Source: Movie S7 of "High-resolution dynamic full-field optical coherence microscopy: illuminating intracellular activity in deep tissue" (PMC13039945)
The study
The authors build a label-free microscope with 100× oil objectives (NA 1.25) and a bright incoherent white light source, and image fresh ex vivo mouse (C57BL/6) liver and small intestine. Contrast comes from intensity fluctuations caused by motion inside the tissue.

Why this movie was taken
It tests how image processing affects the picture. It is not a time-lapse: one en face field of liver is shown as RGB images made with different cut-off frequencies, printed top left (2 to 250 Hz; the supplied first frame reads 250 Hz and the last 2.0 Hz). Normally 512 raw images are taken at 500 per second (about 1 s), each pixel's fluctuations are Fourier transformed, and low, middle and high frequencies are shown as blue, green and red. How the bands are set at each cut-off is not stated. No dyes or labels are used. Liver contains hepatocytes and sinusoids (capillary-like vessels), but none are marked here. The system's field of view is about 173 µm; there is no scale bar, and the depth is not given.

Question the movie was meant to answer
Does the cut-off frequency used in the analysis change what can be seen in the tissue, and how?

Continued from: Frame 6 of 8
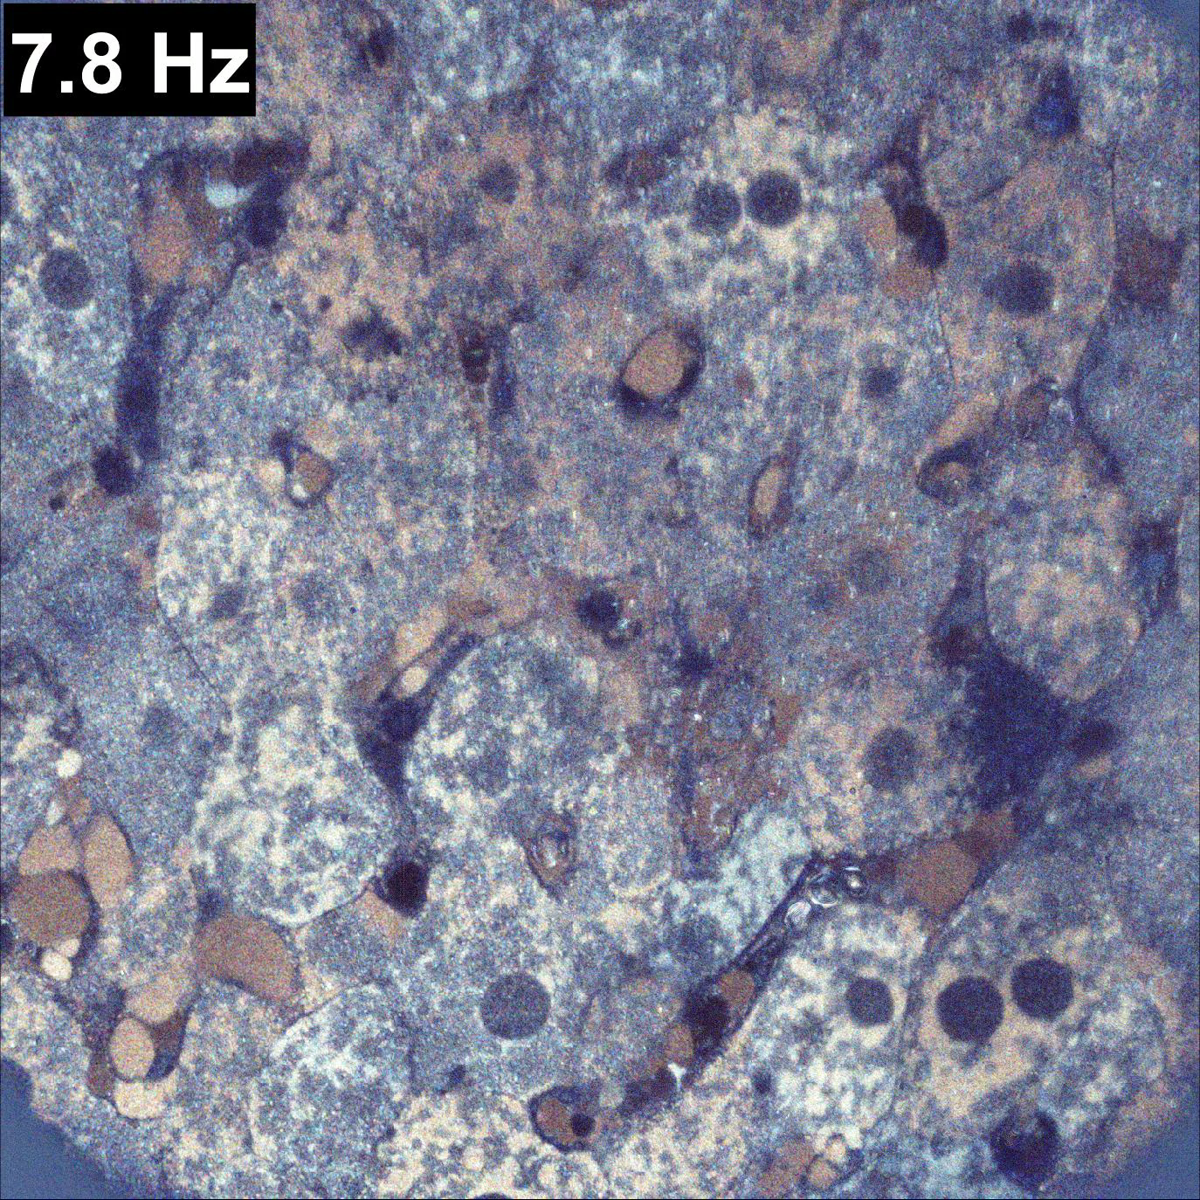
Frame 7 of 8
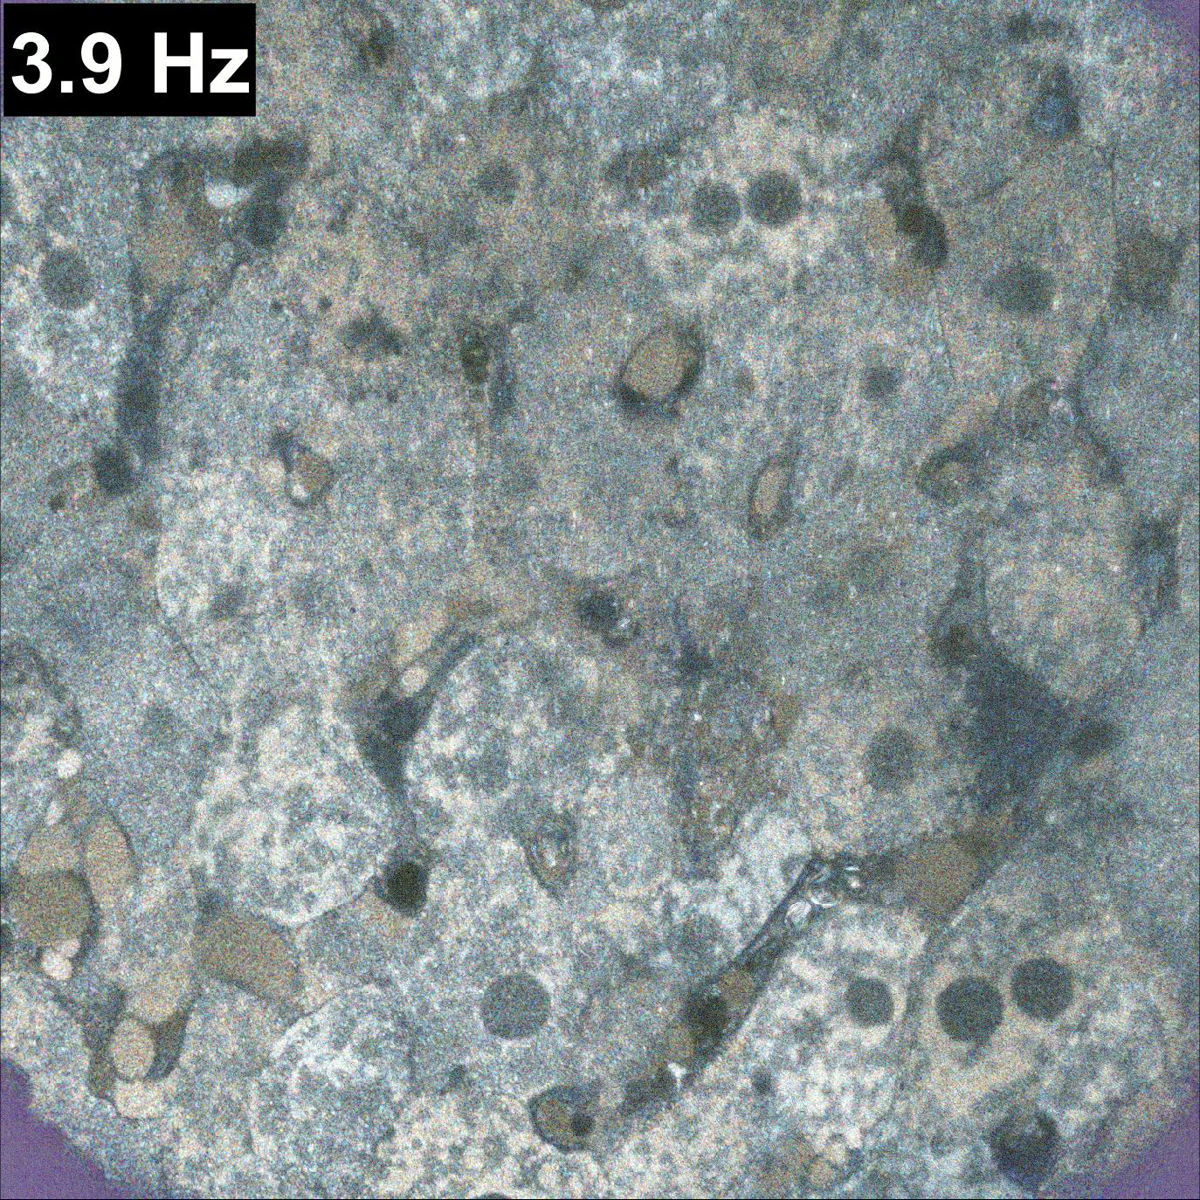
The hepatocytes are unchanged, but motions below 3.9 Hz, with cycles of about 250 ms or more, now barely distinguish cells by frequency balance: most cytoplasm is nearly neutral, and the probable blebs keep only a faint high-frequency cast. The three channels now draw almost the same tissue pattern, as expected when the remaining bands lie close together. The corners outside the tissue image also change balance without any cells, so rising background and display scaling contribute to the overall cast, but they would not make the tissue patterns themselves match.

Vesicles carried axially at 1 µm/s, near 5 Hz, should now be largely excluded, leaving mainly slower drift and jostling. Nuclei remain quieter than cytoplasm, so their quietness is not simply chromatin moving more slowly within the range tested; weaker scattering or smaller displacements probably contribute. Sinusoidal clefts look paler because only their middle- and high-frequency levels rise. Their slow channel is unchanged, so the paling is probably background and scaling rather than new motion in the clefts. With only about four frequencies left, grain obscures fine mottling and thin cell borders.

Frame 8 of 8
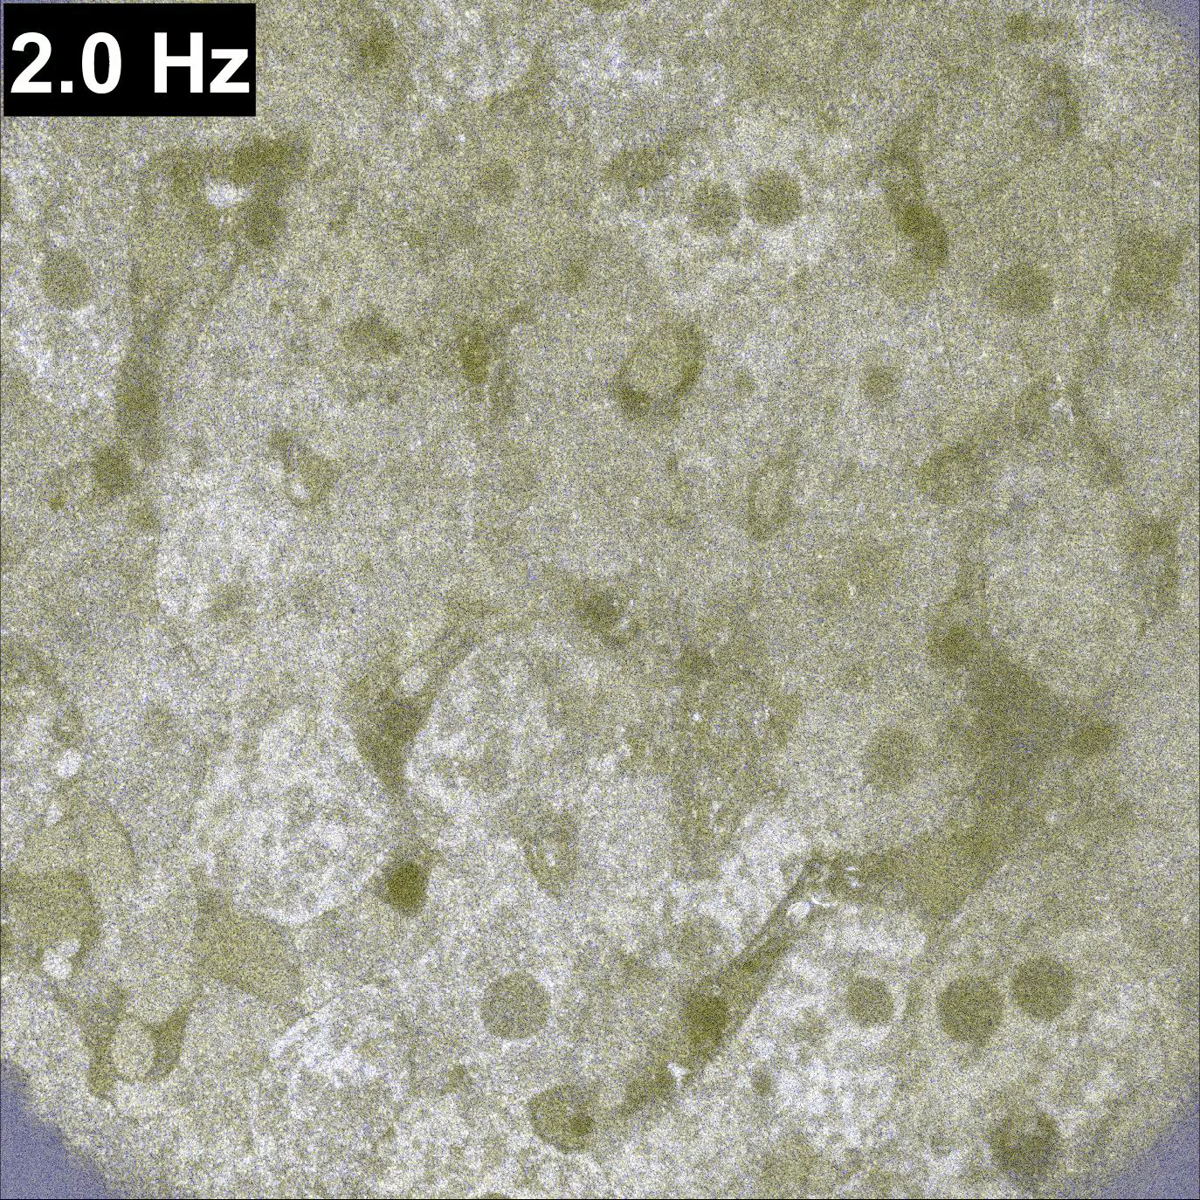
The hepatocytes are unchanged, but motions at or below 2 Hz, with cycles of at least about half a second, no longer rank cells by speed. A recording of about 1 s holds only one or two such cycles, leaving roughly two frequencies for three channels. The middle- and high-frequency channels are now essentially identical, probably because they share one frequency, so the tissue's common cast is not a physiological state.

Fluctuation strength still outlines anatomy: coarse cytoplasmic patches stand out, and nuclei, including the pairs in binucleate cells, stay quiet. The slow channel still shows almost the same picture as in the full-band view, so these contrasts rest on slow motion that was counted all along. Several of the larger probable blebs now rise only about a quarter to a half as far above nuclei as cytoplasm does in the upper channels. One beside the nearly motionless hepatocyte almost merges with the narrow cleft next to it. Fast, small scatterers would leave little power this low, whereas crowded organelles keep more, although grain also hides weak contrast. Slow whole-tissue drift may contribute to what remains. Across the series, cytoplasm-nucleus contrast tolerates a low cut-off, while speed differences, fine mottling and thin borders need a wider band.

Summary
Hepatocytes keep mitochondria, vesicles and other organelles moving through motor transport and thermal jostling, and this motion makes scattered light flicker. All eight frames show the same cells in what is normally about 1 s of recording, so the series steps through frequency cut-offs and shows no cell behaviour over time. The slow channel stays almost the same throughout; only the middle and high bands move down with the cut-off.

At 250 Hz (frame 1), mottled cytoplasm surrounds quiet nuclei, at least two cells are binucleate, and neighbouring hepatocytes differ in frequency balance. Smooth bodies in probable sinusoids, perhaps blebs, are weighted to higher frequencies. Down to 31 Hz (frame 4) this organisation survives, so it does not depend on the fastest motion. From 16 to 7.8 Hz (frames 5–6), cells and blebs converge in balance as the upper bands approach the fixed slow band, and the larger blebs drop from above cytoplasm to slightly below it in the high-frequency channel. At 3.9 and 2 Hz (frames 7–8), speed differences nearly vanish. Organelle-rich cytoplasm still exceeds nuclei, while several blebs fade toward the clefts, probably because fast, small scatterers leave little slow power.

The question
Yes, the cut-off changes what can be seen. From 250 to 31 Hz (frames 1–4), hepatocytes, nuclei, borders and blebs remain distinct; the blebs lose much of their high-frequency lead, while cytoplasm becomes about twice as distinct from nuclei in the high-frequency channel. At 16 and 7.8 Hz (frames 5–6), grain rises and differences between cells weaken. By 2 Hz (frame 8), fine mottling, most thin borders and speed contrast are lost, although many nuclei and the larger dark areas remain.

The movie answers clearly whether visibility changes, and partly why. Lower cut-offs remove fast motion, leave fewer frequencies to average and move the middle and high bands toward the slow one, so cells should converge whatever their spectra. Cell-free corners also change, so background and scaling add to the overall cast.

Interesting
1. Neighbouring hepatocytes differ in frequency balance down to about 16 Hz, and the largest dark patch is probably part of a binucleate hepatocyte with almost no motion, as the depth series of this field (Movie S2) shows. Metabolism, organelle content or uneven damage after excision could explain both. I am confident of the differences but not their cause. Mitochondrial, lipid and viability dyes, ATP depletion and mapping against liver zones would test it.

2. Smooth bodies about 5 to 12 µm across, with some up to about 17 µm long, occupy probable sinusoids, and several fade at 2 Hz. The larger ones may be hepatocyte blebs caused by lack of oxygen; I am moderately sure. Membrane, albumin and red-cell labels, plus imaging from excision onward with and without oxygenation, would identify them.

3. A few small bodies in or beside the clefts stay bright at 2 Hz while adjacent larger bodies fade. Two that I compared exceed cytoplasm in all three channels at every cut-off, so they fluctuate or scatter strongly across the whole band. They may be lipid droplets, organelle fragments or loosely held debris; my confidence in any identity is low. Lipid, mitochondrial and platelet stains, longer recordings and a fixed-tissue control would separate these from drift.

